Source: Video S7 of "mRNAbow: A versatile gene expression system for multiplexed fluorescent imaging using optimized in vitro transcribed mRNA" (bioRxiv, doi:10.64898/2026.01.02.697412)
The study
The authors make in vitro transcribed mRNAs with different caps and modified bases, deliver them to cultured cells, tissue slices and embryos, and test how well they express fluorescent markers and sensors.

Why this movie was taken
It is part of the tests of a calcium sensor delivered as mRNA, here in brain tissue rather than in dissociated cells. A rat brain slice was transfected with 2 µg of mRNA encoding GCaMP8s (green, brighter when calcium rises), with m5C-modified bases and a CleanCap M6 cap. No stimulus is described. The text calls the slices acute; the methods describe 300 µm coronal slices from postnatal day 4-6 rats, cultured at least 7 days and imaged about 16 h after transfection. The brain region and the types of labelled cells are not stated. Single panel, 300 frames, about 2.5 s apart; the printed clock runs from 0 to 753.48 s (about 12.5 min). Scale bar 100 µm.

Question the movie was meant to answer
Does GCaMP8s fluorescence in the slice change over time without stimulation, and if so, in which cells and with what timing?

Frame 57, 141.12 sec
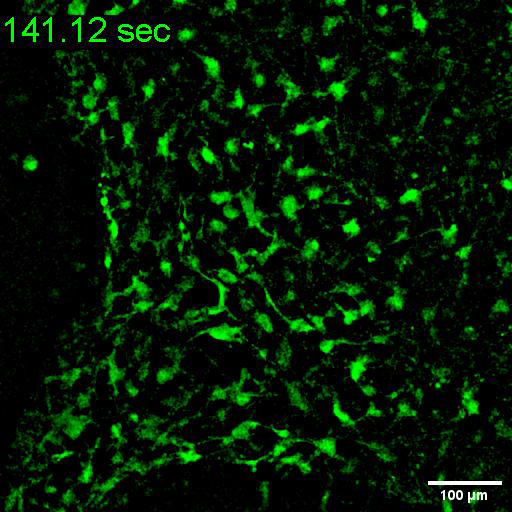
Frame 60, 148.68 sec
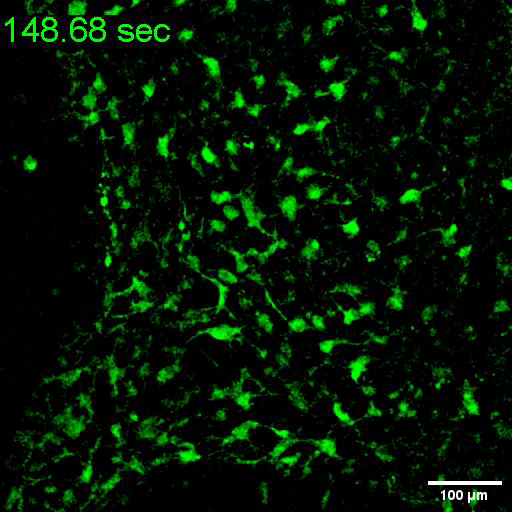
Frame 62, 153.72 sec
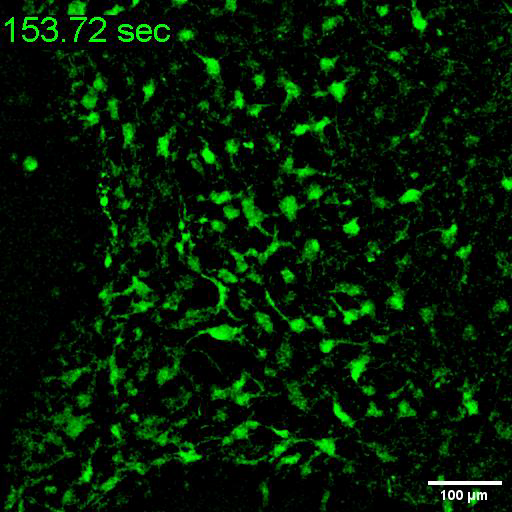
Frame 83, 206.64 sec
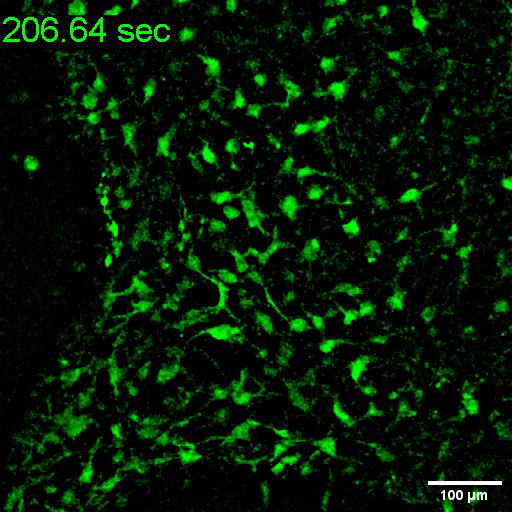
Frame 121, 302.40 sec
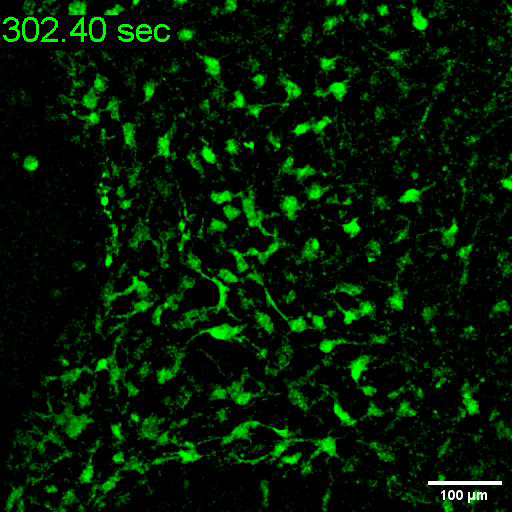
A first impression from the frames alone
A cell with a steady bright soma has branches that signal separately. Frames show the side process toward the bright neighbour lit at 106 s (frame 43) and 300 s (frame 120). The notes report a side-process flash at 181 s. A different, lower process end is bright at 645 s (frame 257) and 731 s (frame 291). The soma looks unchanged throughout. Inference: this cell is not simply dead or calcium-loaded, because at least some of its branches still have a low resting calcium and can raise and clear it. It weakens, for this one cell, the summary's idea that steady bright cells may be injured. It also means a soma-only analysis would score an active cell as silent. The side process could instead belong to an overlapping cell.

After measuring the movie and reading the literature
Calcium flashes in branches beside a quiet soma
In one cultured rat brain slice, short calcium flashes repeat at three spots that look like branches of one cell while its cell body shows no detectable change, an ordinary kind of local signal already described in several types of glia.

What cannot be settled comes first: cell type, cause and physical continuity are untested, because the movie has one plane, no marker and no stimulus.

What is seen is clear. The branched cell in the tissue centre has a thin side process that rises from 34 grey levels to 195 at frame 43, 174 at frame 73 and 219 at frame 120. Its lower process end rises from 95 to 219 at frame 257 and 205 at frame 291. A third spot at the upper left does the same. Each site has 11 large events in 12.6 minutes, mostly one 2.5 s frame long. So 3 of 3 sites flash, with no soma event in 300 frames.

The soma varies by about 2%, has no saturated pixels, and changes by -1.5 to +0.2 levels on average at branch events, within chance. Single rises below about 12% would often be missed. The branch roots stay flat and the sites coincide no more than chance. Drift is slow, and an inverted detector finds 2 events against 666.

Do the spots belong to this cell? In each event I found the brightest path to each candidate soma. The own soma won in 10 of 15 side events, 9 of 11 lower and 13 of 14 upper left. Against this, the neighbour won 5 of 15 side events, and in quiet frames two sites do not separate the candidates. Ownership is likely, not shown.

The pattern is common in this field: 84-112 hot spots, 103 of 112 on dim structures, while 1 of 47 bright somata shows a rise over 10%. The soma floor is about 14%, and 14 of 47 somata lack headroom, so that contrast is softer than the counts suggest.

The interpretation is partly supported. For this one cell, 'not simply dead' is fair if it owns a branch, and a soma-only score would miss it. 'Low resting calcium' does not follow from dimness. The soma is mid-grey, so the result says little about the brightest steady cells.

Glial process signalling is the best explanation, by inference. The paper reports slice transients in one sentence and plots none; its S7 legend repeats the cardiomyocyte wording. The nearest known result is independent process microdomains with rare somatic events in oligodendrocyte precursors (PMC10709653), with similar findings in rat oligodendroglia, organotypic astrocytes and microglia. Only the delivery method is new. The finding is real but ordinary.

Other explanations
1) Hot segments belong to overlapping cells: about 30% for the side process. For: neighbour better connected in 5 of 15 side events, 2 of 11 lower and 1 of 14 upper left go to another cell; non-rising root. Against: own soma wins the majority at each site. The neighbour soma does not rise; it dips 5.8 levels (p 0.001), unexplained, perhaps background subtraction or compression.
2) Soma transients hidden by display saturation: under 5% for rises above 19%. Against: soma unsaturated, branches peak near 220. Rises below about 12%, a display gamma or a saturated sensor remain possible.
3) Motion, focus or flicker: under 3%.
4) Neuronal dendrites or axons: about 25%. For: authors' reading; 2.5 s frames miss fast spikes. Against: no shared events between branches or with the soma.

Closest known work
Nearest, PMC10709653 (opened passages): mouse oligodendrocyte precursors; transients mostly in processes, in microdomains that can act as independent units; somatic events rare; mean duration about 1.3 s; also in acute slices. Same: independent branch sites and quiet soma. Differs: identified cells, mouse, domains about 4.6 um2 (here footprints about 13-20 um long, blurred).
PMC7438061 (opened passages): rat oligodendrocyte-lineage cultures; local transients in discrete process sites, no somatic transients, no neurons needed. Differs: dissociated culture.
PMC7170846 (opened passages): astrocytes in organotypic slices; each node has its own spontaneous pattern, most events confined. Differs: finer scale.
PMC10791787 (opened passages): rat microglia, processes 0.23/min against somata 0.04/min. Differs: slower than the 0.88/min here.
Only abstracts or openings seen: PMC5524333, PMC7402678, PMC5052029.
Left as new: only an example with mRNA-delivered GCaMP8s; no new biology.

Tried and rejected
Y-shaped cell at (222,295): does not match the stated frames. Propagation between soma and branch: none at lags -2 to +4. Branch coordination: at chance. Saturation, drift, flicker, duplicates: rejected. My first field count of 142 spots and 49 somata included clock digits; masked values are 84-112 spots and 47 somata. The fall of field events from 299 to 179 per 50 frames was counted with the clock and was not pursued. A check failed on a typing error and was rerun as a check.

